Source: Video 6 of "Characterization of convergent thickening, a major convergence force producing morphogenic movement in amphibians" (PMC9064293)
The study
The authors cut pieces from early Xenopus laevis embryos, culture them away from the rest of the embryo and film them, to learn which shape changes each region makes by itself around gastrulation.

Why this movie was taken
It follows a sandwich explant of the dorsal 120° of the marginal zone, made by pressing two such pieces together inner face to inner face under cover glass so that the epithelium heals around the edges. No treatment is stated and no fluorescent marker is mentioned; contrast includes natural pigment. The lower edge is vegetal. The lower, generally paler region is the involuting marginal zone (IMZ); the region above it is the non-involuting marginal zone (NIMZ). Presumptive bottle cells belong to the surface epithelium near the vegetal edge. One explant fills the view; the label is cropped ("...vent, bot dorsal"). Filming runs from Stage 9+ (1.75 h before gastrulation onset) to early neurulation (7.75 h after), 3 min per frame. Scale bar 500 µm.

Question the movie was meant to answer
How do the explant's outline, its two regions and its surface epithelium, including the bottle cell area, change over time?

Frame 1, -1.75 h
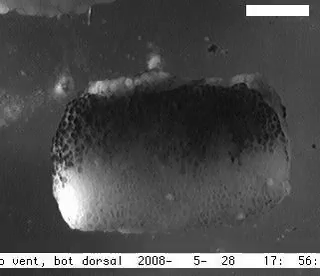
The explant is two dorsal marginal zone pieces healing into one, with surface epithelium outside and deep mesenchymal cells within. Its pale IMZ contains prospective mesoderm beneath endodermal epithelium, while the darker NIMZ above it is largely prospective posterior neural tissue, its epithelium richer in pigment granules. In whole embryos, bottle cells constrict their apices and help begin blastopore invagination. The IMZ then rolls inward as marginal tissues converge, by thickening or by mediolateral cell intercalation that also extends the tissue along the animal-vegetal axis. Cut away from the vegetal endoderm, blastocoel roof and the rest of the marginal ring, the explant will show which changes its tissues can generate themselves, and when.

At this pre-gastrula stage the explant is a broad, rounded block, about 1.9 mm mediolaterally by 1.2 mm animal-vegetally, with no visible waist or extension. Pigment grades from NIMZ to IMZ without a sharp boundary, and individual epithelial cells are distinct along the flanks. Pale, rounded cells at the animal margin are probably exposed deep cells, suggesting that epithelial closure is incomplete there. No concentrated dark band marks constricted bottle cell apices near the vegetal edge, although glare could hide pigment at one corner.

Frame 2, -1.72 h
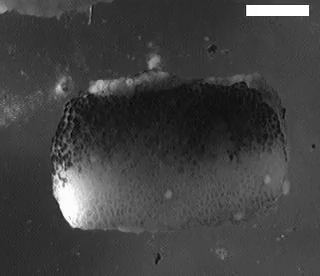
The explant is settling, and the IMZ gives slightly. Over this roughly 3-minute step the IMZ epithelium narrows by about 1% mediolaterally, while the NIMZ holds its width and neither region measurably extends. The outline barely shows this: the IMZ stays broad at the vegetal edge and the NIMZ has no waist. Pigmented epithelial cells along one flank can be matched between frames, including a small cluster at the pale-dark transition, and they keep the same neighbours, so the sheet has not visibly rearranged there. Nearer the animal end, the flank cells look slightly more compressed side to side and the opposite flank sits marginally inward. This is probably the new sandwich recoiling from cutting or settling under the cover glass, and one small step cannot show an active tissue movement.

Pale cells remain exposed along the animal margin, so healing there is still incomplete. No dark line of constricted apices has appeared in the presumptive bottle cell area, giving a baseline for timing that later change.

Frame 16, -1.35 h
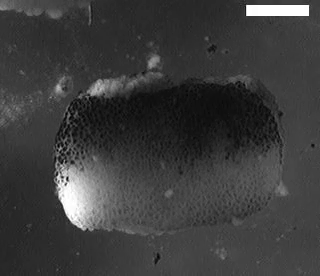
The explant is rounding up and narrowing slightly, the IMZ a little more than the NIMZ. Both flanks have drawn in gradually over about 22 minutes, taking mediolateral width from roughly 1.87 to 1.81 mm, while animal-vegetal length has barely changed. The epithelium narrows by about 2% over the NIMZ, 3% over the middle IMZ and 5% near the vegetal edge, and the vegetal corners become blunter. Healing and rounding of the cut block probably contribute to both regions. The vegetal bias would also fit early convergence by thickening, which in other work is attributed to a tissue surface tension mechanism in the IMZ (PMC5896886), so the two are not sharply separate; thickness along the line of sight is hidden here.

The surface epithelium now shows more distinct cell outlines well in from the flank. Flank cells that looked narrow and crowded appear rounder and more evenly packed, so the slight compression noted earlier did not persist. Pale cells remain at the animal margin, and the vegetal rim has become lumpier with small pale bulges, probably deep cells at an unfinished seam. Pigmented outlines are clearer near part of the vegetal edge, but no continuous dark band indicates bottle cell constriction yet.

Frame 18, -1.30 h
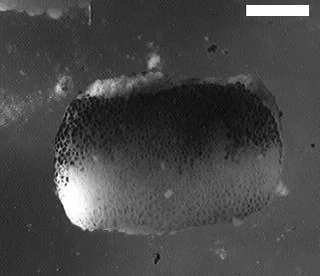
The explant nearly holds its shape over these 3 minutes, but the IMZ is still slowly converging. Its epithelium narrows by about 0.4%, while the NIMZ keeps its width and neither region measurably lengthens. The outline hardly registers so small a step, and its pace fits gradual tissue compaction better than a sudden contraction. Narrowing confined to the IMZ is less expected if the whole block were rounding passively, and would fit early convergence by thickening there, though thickness is hidden.

The surface epithelium also stays in place: the few pigmented cells at the pale-dark boundary on one flank keep their neighbours and spacing, with no visible intercalation or division among them. Deep cells still appear exposed along the animal margin. At the vegetal rim, one pale bulge stands out slightly more roundly, probably a loose deep cell at the seam, though a change this small may not last. The presumptive bottle cell area still has no concentrated pigment line. Brighter glare at one vegetal corner hides pigment there, so the absence of apical constriction can be judged only along the rest of the edge.

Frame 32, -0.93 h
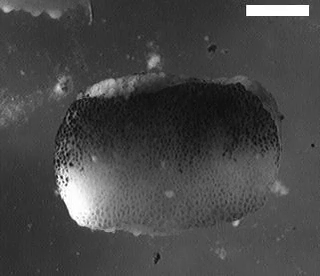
The IMZ is now converging while the NIMZ holds its width. Over about 22 minutes the IMZ epithelium narrows by 3-4% and its vegetal corners draw in, most clearly on the flank away from the glare, while maximum explant width stays near 1.8 mm. The unchanged total length hides opposite changes: the middle IMZ epithelium lengthens by about 5% along the animal-vegetal axis and the NIMZ epithelium shortens by about 2-3%. Whole-block rounding would narrow both regions, so the IMZ's lead fits early convergence by thickening of its deep cells better. The lengthening may be the surface sheet stretching to keep its area as it is narrowed; deep cells and thickness are unseen, so some early intercalation cannot be excluded.

The vegetal seam is active: small pale bulges emerge along it partway through the interval and then partly flatten, and the isolated bulge toward the opposite corner shrinks. These are probably loosely attached deep cells being drawn in or shed as the epithelia join. Pale tissue remains exposed at the animal margin.

Pigmented flank cells now look smaller and more closely packed, perhaps through division or apical narrowing, though the changing surface angle could contribute. The vegetal edge still shows no continuous dark band of bottle cell apices.

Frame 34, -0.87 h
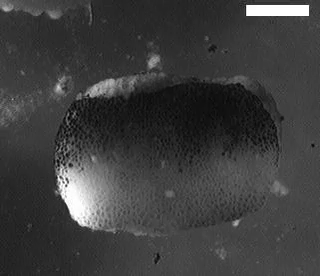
The IMZ keeps narrowing very slowly over these few minutes while the NIMZ holds its width. The IMZ epithelium loses about 0.5% of its breadth and lengthens by about 1%, too little to alter the outline, so the slow convergence continues at its earlier pace and has not become rapid. The surface epithelium otherwise stays stable: the darkly pigmented cells at the pale-dark transition, both near the flank and farther in, hold their spacing, which argues against substantial intercalation or shear in the sheet there.

The vegetal seam looks slightly smoother, as the small pale bulges flatten further. This probably continues the settling of loose deep cells as the epithelia join, but the step is small. The animal margin still exposes pale tissue, so healing there lags behind.

Cell outlines within the IMZ are a little less crisp and more mottled, which could come from focus or lighting and is not evidence of changed cell shape. Pigment remains scattered near the vegetal edge on the side away from the glare, without the continuous dark band expected of constricting bottle cells.

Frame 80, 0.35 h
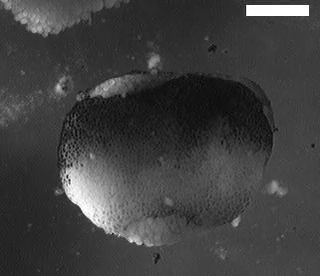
Bottle cells are now probably constricting their apices. Pigment gathers gradually around -0.05 h and by 0.35 h forms a dark, uneven arc across the middle of the vegetal IMZ, as expected when shrinking apices concentrate cortical granules. Vegetal to the arc, a patch of pale, larger cells has widened and bulges outward. These are probably residual vegetal endoderm, or deep cells not covered by epithelium, so the pale seam tissue I expected to settle has instead expanded.

The IMZ converges throughout the interval while the NIMZ epithelium keeps its width, leaving a tapered vegetal end. The IMZ epithelium narrows by about a tenth in its middle and a fifth near the arc, and its middle also lengthens by about a tenth. Maximum explant width falls from about 1.79 to 1.71 mm, while total length gains roughly 0.1 mm, much of it at the bulge. Without a waist or a clearly longer IMZ as a whole, convergence by thickening still seems likelier than intercalation-driven extension, with the surface sheet deforming over it. Late in the interval bottle cell constriction could add to the stretch: a pale speck apparently attached to the IMZ surface shifts toward the arc. Thickness remains hidden. Animally, the exposed pale margin has shrunk and smoothed, consistent with continued healing.

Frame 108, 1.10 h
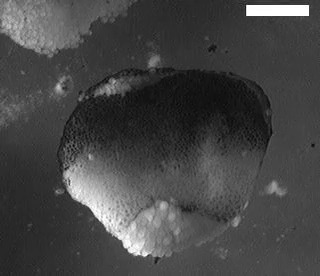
The bottle cells keep constricting, and the apical pigment condenses from an uneven arc into a narrow dark line that spreads laterally toward the flank away from the glare. The line also shifts animally by roughly 50 µm, closing on a pale surface speck that hardly moves. Middle IMZ tissue between them has therefore shortened or been covered.

Vegetal to this line, the pale cells round up and bulge outward, and their patch spreads in both directions until it meets the speck and partly hides the arc's centre. The IMZ is probably squeezing them out as its margin tightens; spreading or loosening of the pale cells could contribute.

The IMZ narrows gradually by about a tenth near its vegetal end, while the NIMZ stays near 1.7 mm wide, so the taper steepens. Length rises about 0.1 mm, mostly at the bulge, so IMZ extension is still not evident. This favours convergence by thickening, though thickness is unseen. The animal gap continues healing as pigmented epithelium encroaches on the exposed pale tissue.

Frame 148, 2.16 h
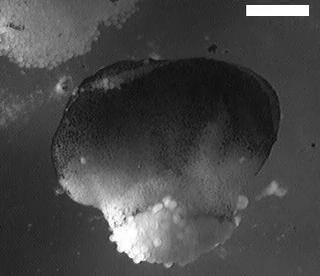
The explant's two regions now change in opposite ways: the IMZ tightens while the NIMZ spreads. Near the bottle cells, the IMZ flank on the glare side draws inward gradually from about 1.4 h, producing a notch and a bulging shoulder by 2.16 h. Between the surface specks at the pigment boundary and the bottle cell line, the IMZ surface shortens at first. Narrowing without elongation fits convergence by thickening better than intercalation-driven extension, though surface rolling under at the line could also shorten it. From about 1.8 h, however, the pale cells riding on the line's centre stop advancing animally and begin to drift back vegetally, so the axial IMZ is probably just starting to lengthen.

Apical constriction probably reaches the glare-side flank, where pigment clusters along the pale patch. The line's arc flattens, and pale cells hide its centre. Together they form a collar around the pale vegetal cells, which protrude about 80 µm farther.

The NIMZ widens from about 1.7 to 1.8 mm and its animal margin advances about 80 µm. Its own epithelium stretches in both directions, by about 17% along the animal-vegetal axis and 8% across, which looks like epiboly-like spreading, although flattening under the cover glass could contribute. The animal gap keeps narrowing.

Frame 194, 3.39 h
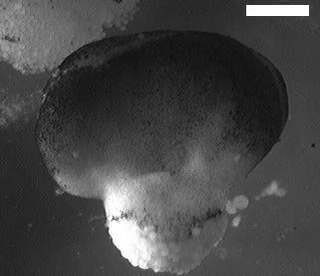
The IMZ appears to have switched from narrowing without lengthening to convergent extension. Its glare-side notch sharpens into a waist against the shouldered NIMZ, while the opposite flank draws away from stranded loose cells. Mid-IMZ tissue lengthens vegetally: pale cells perched on the bottle cell line shift about 250 µm, slowly at first and fastest after about 3 h. The line's flanks hardly move, so its arc reverses. Mediolateral intercalation among deep cells, probably strongest near the midline, would produce this, though those cells are unseen.

At the line's centre, pigment becomes broader and streaky while its flanks stay dark. Bottle cell apices there may be stretching or beginning to respread. The pale vegetal patch shortens as IMZ surface advances, and its outer cells pack more smoothly, reversing its earlier expansion.

The NIMZ spreads steadily to about 2.0 mm wide, and its animal margin advances about 200 µm. Growth in both directions suggests epiboly-like thinning rather than convergence. The animal gap narrows further.

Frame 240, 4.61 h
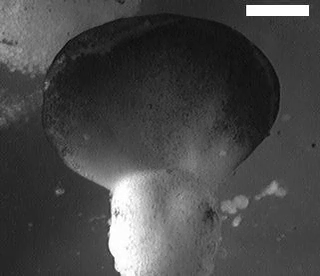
Convergent extension now dominates the IMZ, while the NIMZ switches from spreading to convergence. The IMZ narrows gradually by about a tenth at the bottle cell level and becomes a parallel-sided column, its tip pushed out of view from about 3.8-4.0 h, so total length is no longer measurable. Mediolateral intercalation of unseen deep cells remains the likely driver.

Axial surface moves vegetally fastest: pigment at the bottle cell line's centre disperses and is lost by about 4.0 h, while lateral clusters persist. The glare-side cluster has shrunk by 4.61 h, but the opposite one is still dark and compact. Central bottle cell apices are probably respreading, as dorsal bottle cells are known to begin doing around stage 11 (PMC5896886), or being stretched and carried away. Continuous epithelium replaces the pale vegetal cells in view.

The NIMZ stays near 2.0 mm wide until about 3.8 h, then narrows to about 1.9 mm as its animal margin advances about 130 µm, slowing late. Its vegetal epithelium begins to converge sooner, from about 3.5 h, and narrows by about a tenth while lengthening by a tenth to a fifth; attached specks on its opposite sides approach by roughly 200 µm. The NIMZ's own convergent extension is therefore probably beginning beside the IMZ, although pull from the narrowing IMZ could contribute.

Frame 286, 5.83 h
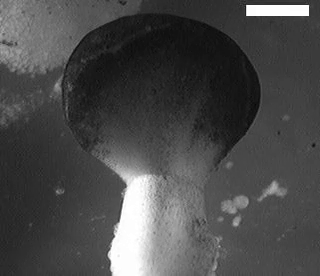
Convergence now takes hold of the whole NIMZ and is strongest beside the IMZ. The NIMZ narrows steadily, slightly faster late, from about 1.9 to 1.6 mm, and its vegetal part by about a third, so its shoulders become a funnel. Total NIMZ length hardly changes, because the animal margin stops advancing and the NIMZ-IMZ border moves only about 35 µm vegetally. Within that length, however, the strip beside the IMZ lengthens by roughly a sixth while the animal part shortens by nearly a tenth. Mediolateral intercalation of posterior neural deep cells probably drives convergent extension in the vegetal strip. Narrowing outpaces lengthening everywhere, so some of it probably becomes thickness, especially animally, reversing the earlier spreading, though thickness is hidden.

The IMZ neck narrows by about a quarter, while tissue farther vegetally stays broad, turning the parallel column into one that flares toward its tip. The tip is out of view, but the surface just vegetal to the border lengthens by about a quarter, so IMZ convergent extension continues there.

The glare-side bottle cell pigment is lost by about 5.2 h and the opposite cluster fades and breaks up, consistent with lateral apices respreading.

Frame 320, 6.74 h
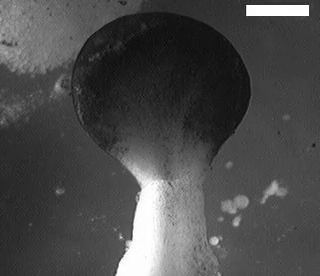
Convergent extension now spreads up the NIMZ from its vegetal strip, though narrowing still outpaces lengthening. NIMZ width falls steadily from about 1.6 to 1.4 mm, while the NIMZ-IMZ border shifts vegetally by about 50 µm and the animal margin edges outward by perhaps 10 µm. The modest 4% gain in total length is uneven: midline epithelium lengthens by about 15% beside the border and 7% in the middle of the region, while the animal part shortens slightly. The vegetal half narrows by almost a third, fitting mediolateral intercalation of neural deep cells strongest there, with some convergence probably still becoming hidden thickness.

The IMZ neck narrows by about a fifth, and extension shows locally: its surface just vegetal to the border lengthens by more than a third. The pigmented lateral cluster slides vegetally by well over 100 µm, outpacing the border, and the start of the flare retreats with it, as the surface between is drawn into axial streaks.

The cluster becomes diffuse near the edge of view, consistent with bottle cell respreading, but transport and stretching could also explain its loss. Rounded, probably shed cells stay behind as the IMZ flanks withdraw.

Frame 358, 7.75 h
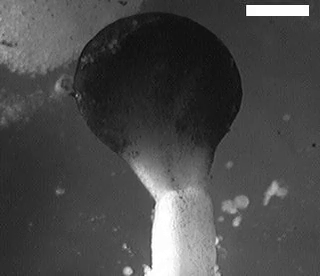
Lengthening now reaches farther up the NIMZ. Its maximum width falls steadily by about 6%, from roughly 1.42 to 1.33 mm, while the NIMZ-IMZ border moves vegetally by about 80 µm and the animal margin stays still, lengthening the region by about 6%. Along the midline the epithelium lengthens most, by nearly a fifth, in the middle of the NIMZ, and no part still shortens, fitting mediolateral intercalation of neural deep cells spreading animally. The midline epithelium narrows by about 14-20%, more than the outline, so in much of the region some convergence may still go into hidden thickness. Sparse pigmented cells near the border increasingly line up along the midline, probably as converging flanks crowd the epithelium together.

The IMZ neck narrows by about a further eighth and the surface just vegetal to the border lengthens by about a sixth, so extension continues. The flare slides vegetally out of view by about 7.6 h, leaving a column roughly 0.5 mm wide. The column also swings sideways, so one flank reaches a stranded cell it had withdrawn from. This is probably bending from uneven extension or resistance at the hidden tip.

No bottle cell line remains in view, but the departed cells' final shape cannot be judged. The explant has generated thickening-like convergence, then extension, without the rest of the embryo.

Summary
The explant's cells reshape it in stages without the rest of the embryo. From -1.75 to about -0.9 h, it slowly rounds as the cut edges heal, but from about -1.3 h only the IMZ epithelium keeps narrowing. From about -0.05 h, bottle cells probably constrict their apices, gathering pigment into an arc and, by 1.10 h, a dark line. The IMZ meanwhile tapers; its middle surface lengthens by about a tenth up to 0.35 h, but the region as a whole gains little length, fitting convergence by thickening, although thickness is unseen. Pale vegetal cells bulge out beyond the line. The NIMZ then spreads, from about 1.7 mm wide at 1.10 h to 2.0 mm at 3.39 h, probably by epiboly-like thinning.

Axial IMZ tissue begins moving vegetally at about 1.8 h and rapidly after 3 h, and the IMZ becomes a column, probably through mediolateral intercalation of deep cells. Central bottle cell pigment disperses by about 4.0 h. The NIMZ narrows first beside the IMZ, from about 3.5 h, then throughout, reaching 1.33 mm at 7.75 h. Its vegetal strip lengthens as it narrows, but the whole region lengthens measurably only after 5.83 h. The IMZ column is then about 0.5 mm wide.

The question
The movie answers partly: clearly for outline and regional timing, less so for mechanism and bottle cell fate. The outline changes from a broad block (-1.75 and -1.30 h) to a vegetally tapered form (1.10 h), then a broad NIMZ on a narrow IMZ column (4.61 h), then a funnel-necked bulb (7.75 h). The IMZ converges first and strongly extends later; the NIMZ spreads before converging and extending from its vegetal side. Surface epithelium closes much of the animal gap and replaces the pale vegetal cells in view. Bottle cell pigment concentrates by 1.10 h and has left the midline by 4.61 h, fitting constriction then respreading. Thickness, deep cells and, after 3.8-4.0 h, the IMZ tip are unseen.

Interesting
First, NIMZ convergent extension begins beside the IMZ and later spreads through the region. A signal or pull from the IMZ could pattern it, or the NIMZ could carry its own timetable. In another movie of this study, paired NIMZ tissue without IMZ narrows by only about a fifth over nearly 9 h and forms no column, which favours dependence on the IMZ, though those explants were built differently. I am confident of the order, not the cause; dorsal NIMZ cut away at successive times, with deep cells tracked, would test this.

Second, bottle cell pigment disperses at the midline before the flanks, just as axial tissue surges vegetally; a larger dorsal explant in this study also breaks its line near the midline first. Extension may stretch central apices open, or those cells may respread on an earlier schedule. The order is fairly clear, the cause uncertain. Membrane-labelled apices, with intercalation blocked by inhibiting planar cell polarity, could separate these.

Third, pale vegetal cells bulge outward during IMZ narrowing, then retreat from view as epithelium advances. A tightening IMZ collar may squeeze them out before epithelium covers them, though loosening or shedding is possible. I am moderately sure of the sequence; lineage labelling and laser cuts across the collar would test it.

